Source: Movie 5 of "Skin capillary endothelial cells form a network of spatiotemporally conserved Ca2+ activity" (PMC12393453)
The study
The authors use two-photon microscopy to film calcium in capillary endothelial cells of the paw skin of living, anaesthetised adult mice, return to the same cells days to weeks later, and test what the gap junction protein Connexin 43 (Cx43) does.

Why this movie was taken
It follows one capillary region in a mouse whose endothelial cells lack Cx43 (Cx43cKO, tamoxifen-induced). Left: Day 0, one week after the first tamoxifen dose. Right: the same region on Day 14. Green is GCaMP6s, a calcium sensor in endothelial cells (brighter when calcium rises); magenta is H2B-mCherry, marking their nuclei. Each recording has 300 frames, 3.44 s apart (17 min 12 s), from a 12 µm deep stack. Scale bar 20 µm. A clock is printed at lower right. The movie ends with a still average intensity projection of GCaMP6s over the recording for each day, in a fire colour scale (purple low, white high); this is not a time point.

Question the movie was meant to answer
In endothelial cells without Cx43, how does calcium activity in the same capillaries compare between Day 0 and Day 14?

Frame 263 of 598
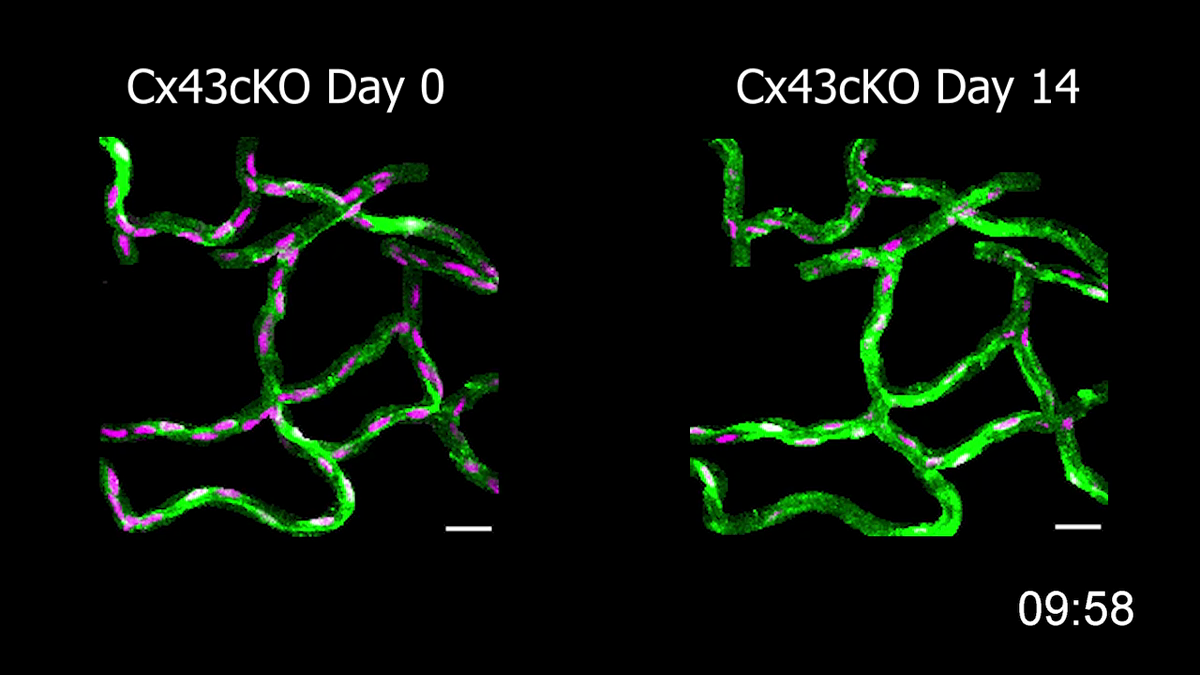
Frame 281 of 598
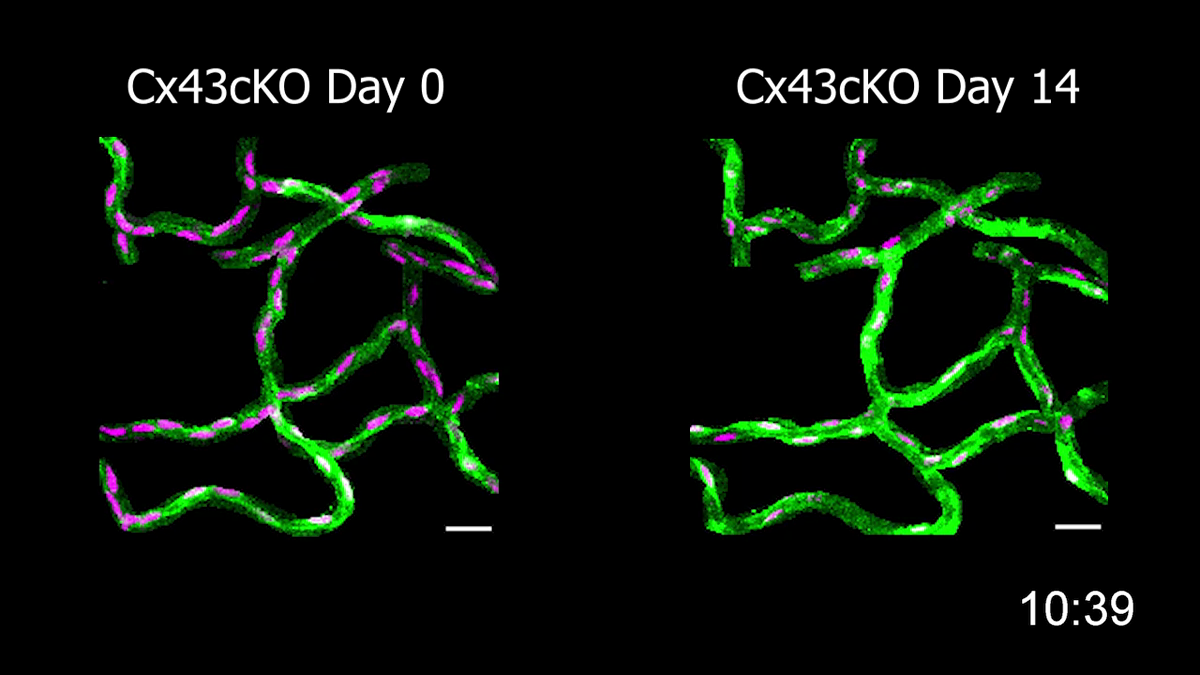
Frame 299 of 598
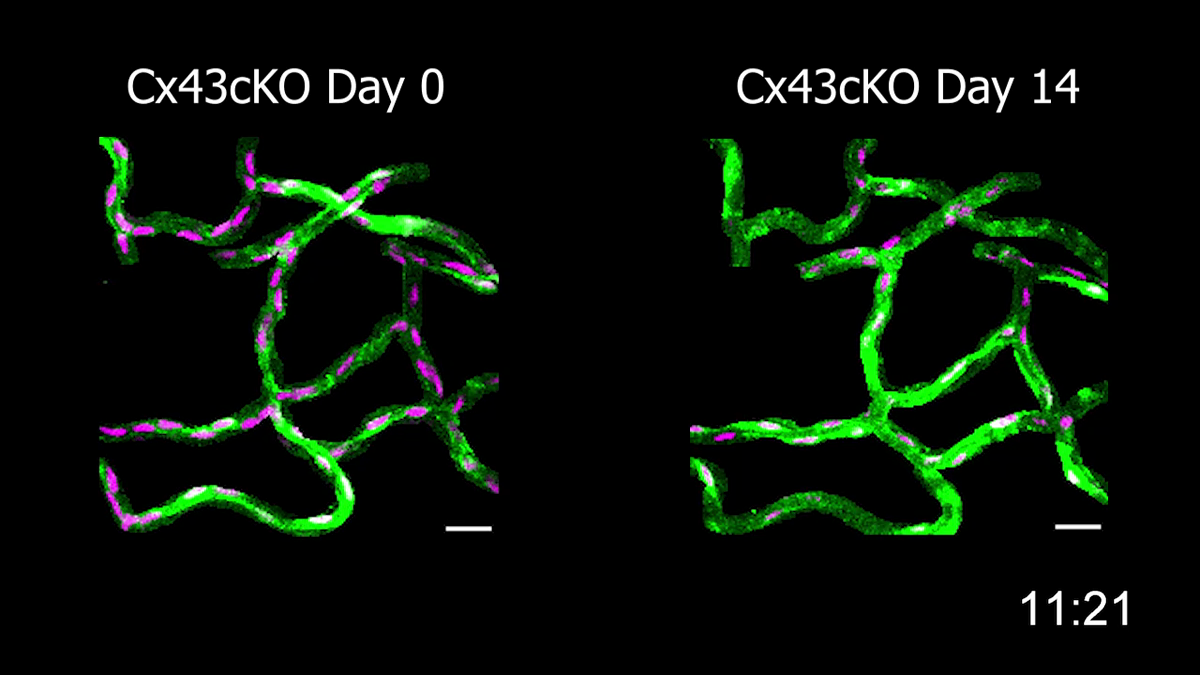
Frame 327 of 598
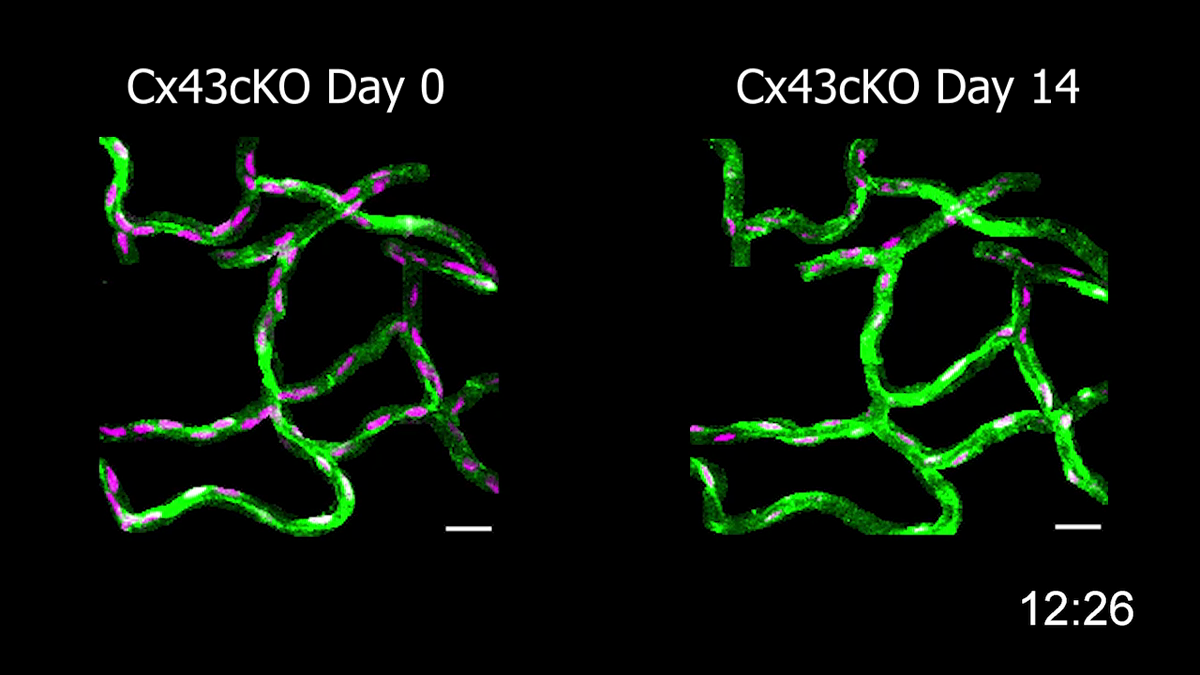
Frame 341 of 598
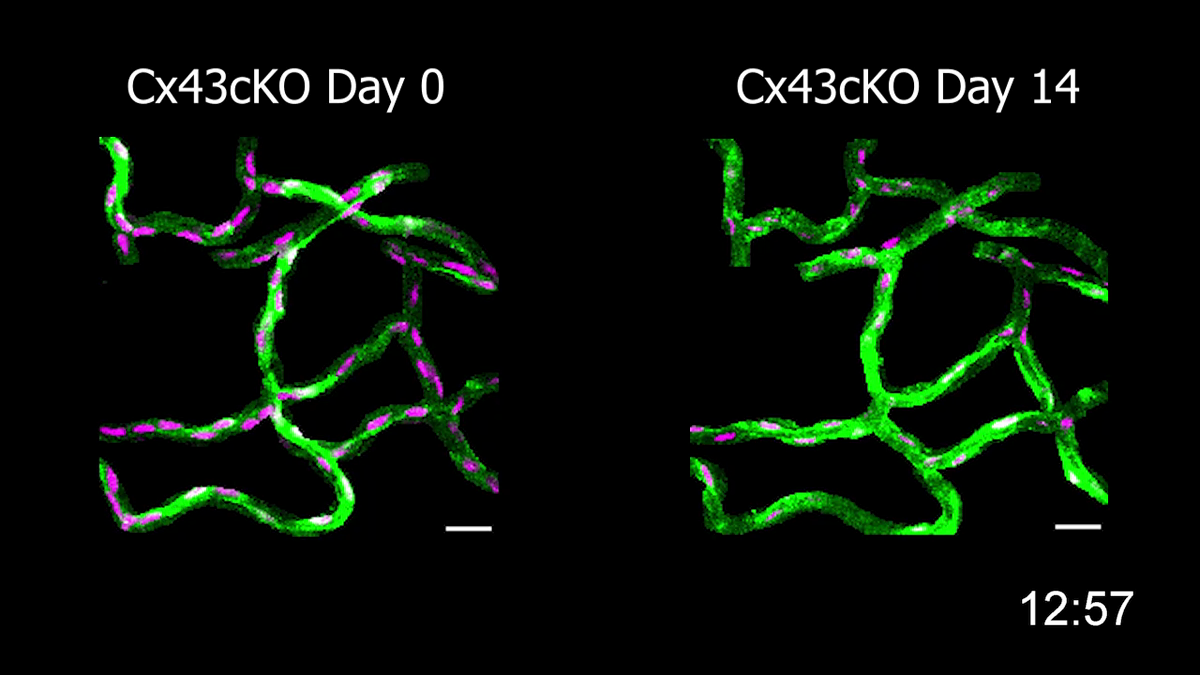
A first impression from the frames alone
A slow calcium wave recruits neighbouring cells without Cx43, stops sharply, and leaves cells to recover separately. Seen (notes): the left end is raised at 11:17-11:21, the signal reaches the crossing at 11:31 and stops about 60 µm along at 11:38, near 3 µm per second. The first cell recovers by about 11:55, but the crossing cell is still high at 12:26; frame 316 shows the crossing stretch high. Inference: onset can be handed on (other connexins, released ATP, or residual Cx43) while the size and duration of each response stay private to the cell. Weak coupling may therefore relay a trigger without evening out calcium. The abrupt end suggests a border with a refractory or poorly coupled cell.

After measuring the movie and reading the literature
One slow calcium wave despite Cx43 deletion
Once in one recording of a mouse engineered to lack the gap junction protein Cx43 in its vessel-lining cells, a calcium rise crept about 73 micrometres along a skin capillary in roughly 22 seconds, probably through more than one cell, with a weak rise further on as it ended.

What cannot be tested here comes first: no membrane label, no Cx43 stain of these cells, no blocker, and one event. The cause of the wave and its independence from Cx43 are therefore inferences.

The wave itself is seen. On Day 14 in the Cx43cKO mouse, calcium rose at the left of the upper vessel at about 11:17 and the bright front reached about 73 um by about 11:38. Onset against distance is close to linear, 3.4 um/s, r = 0.97. The lag covers about six frames, so z-slice order cannot create it. It was the largest ordered spread found in 14 panels: 48 blocks, against 34 for the next and at most 14 in shuffled data.

It probably crossed cells. The front hesitated for 4-5 s near 20 um, nuclei lie along the path, and durations were about 30, 52 and 62-65 s. An overlapping vessel makes the nuclei less certain.

The first reading needs three corrections. The wave did not simply stop: as the front ended, the stretch at 84-114 um rose weakly within one frame, its largest step in the recording, though 75-83 um hardly changed. Refractoriness is not supported: the 56-70 um stretch had been active until about 45 s earlier and fired fully again. Recovery is not wholly private: everything from 24 to 70 um fell within about 7 s. Clipping prevents any statement on response size.

One count speaks against slow relay as a habit of this vessel. Its right stretch took four large steps; in three, a left stretch stepped within two frames, and only one showed the slow order. Shared excitation, for instance by a pericyte, is therefore a live rival.

Nor is ordered spread special to the knockout. Smaller ordered clusters exceeded shuffled data in 4 of 7 control panels and 2 of 7 knockout panels, target included; those I checked by eye in control did travel, while a knockout one did not convince.

Figure 2 and the passages I read report persistent activity and clusters, not order or speed; supplementary figures were read as text only. The nearest opened work is artery waves that need no gap junction diffusion (PMC12243451) and purinergic relay in brain capillaries (PMC7935492). What is left as new is one spontaneous example in living skin with endothelial Cx43 deletion, at odds with the lung result that the source cites.

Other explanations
1. An outside cue (pericyte, flow, other tissue cell) excites cells in turn, about 18%. FOR: 3 of 4 joint rises were nearly simultaneous; the paper argues that neighbouring cells drive EC calcium through L-type channels. AGAINST: a front as orderly as r = 0.97 needs a cue that itself moves at 3.4 um/s. Not testable here.
2. One long cell with an intracellular wave, about 12%. FOR: smooth onset inside 21-51 um. AGAINST: several nuclei, step near 20 um, twofold difference in recovery. No membrane label, so not excluded.
3. Z-order, gain jump or motion, below 5%. AGAINST: lag of about 6 frames, panel-wide step 0.1, vessel static by eye.
Within the best explanation: residual Cx43 in unrecombined cells carries it (perhaps 20% of that case); nothing in the movie decides.
Separate claim, a refractory or poorly coupled border ends the wave: about 15%. AGAINST: the 56-70 um stretch refired about 45 s after its earlier response ended (index 189 to 202), and the far stretch rose with it at 170-171 and again at 202-204. FOR: the bright front does end at 73 um and the 75-83 um stretch hardly responds.

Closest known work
Nearest opened: PMC12243451. In intact resistance arteries IP3 uncaging starts a regenerative endothelial calcium wave that does not need gap junction diffusion; the Cx43-derived blocker Gap27 did not change it. Same: relay without Cx43 coupling. Differs: evoked, ex vivo artery, about 70 um/s against 3.4 um/s here.
PMC7935492 (opened): brain capillary preparations show slow, short-range intercellular calcium signals relayed by Panx1, ATP and P2X. Same: slow capillary relay. Differs: brain, evoked, not a Cx43 knockout.
PMC12393453 (source, opened): clusters and persistent activity, no directed wave found in what I read.
PMC13738708 (abstract only): injury wave in endothelium ending at a reproducible boundary, 197 um.
PMC3531288 (abstract only): calcium waves along chains of human endothelial cells.
Counter-example, as cited by the source (ref. 69, not opened): spread between alveolar capillaries abolished in endothelial Cx43 knockouts.
Left as new: one spontaneous example in living skin of an endothelial Cx43 knockout.

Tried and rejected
The first centre line lay about 12 px below the vessel and was discarded, then redrawn. A loose wave counter gave as many hits in time-shuffled as in real data in many panels and was dropped. The stricter version found the target at 48 blocks; the largest shuffled cluster in any panel was 14, and the largest other real one 34. A Movie 7 knockout hit was not convincing by eye. A control Day 14 hit of the looser counter (50 blocks, 96 um) was a slow, multi-event build-up, not one clean front, and did not pass the stricter one. Z-order, panel-wide brightness change and duplicate frames were rejected. The refractory border was not supported. Day 0 against Day 14 was not compared because both are clipped. Other segments stepped without any wave (15-20 um: 14 steps; 24-36 um: 6), so most rises here do not travel.

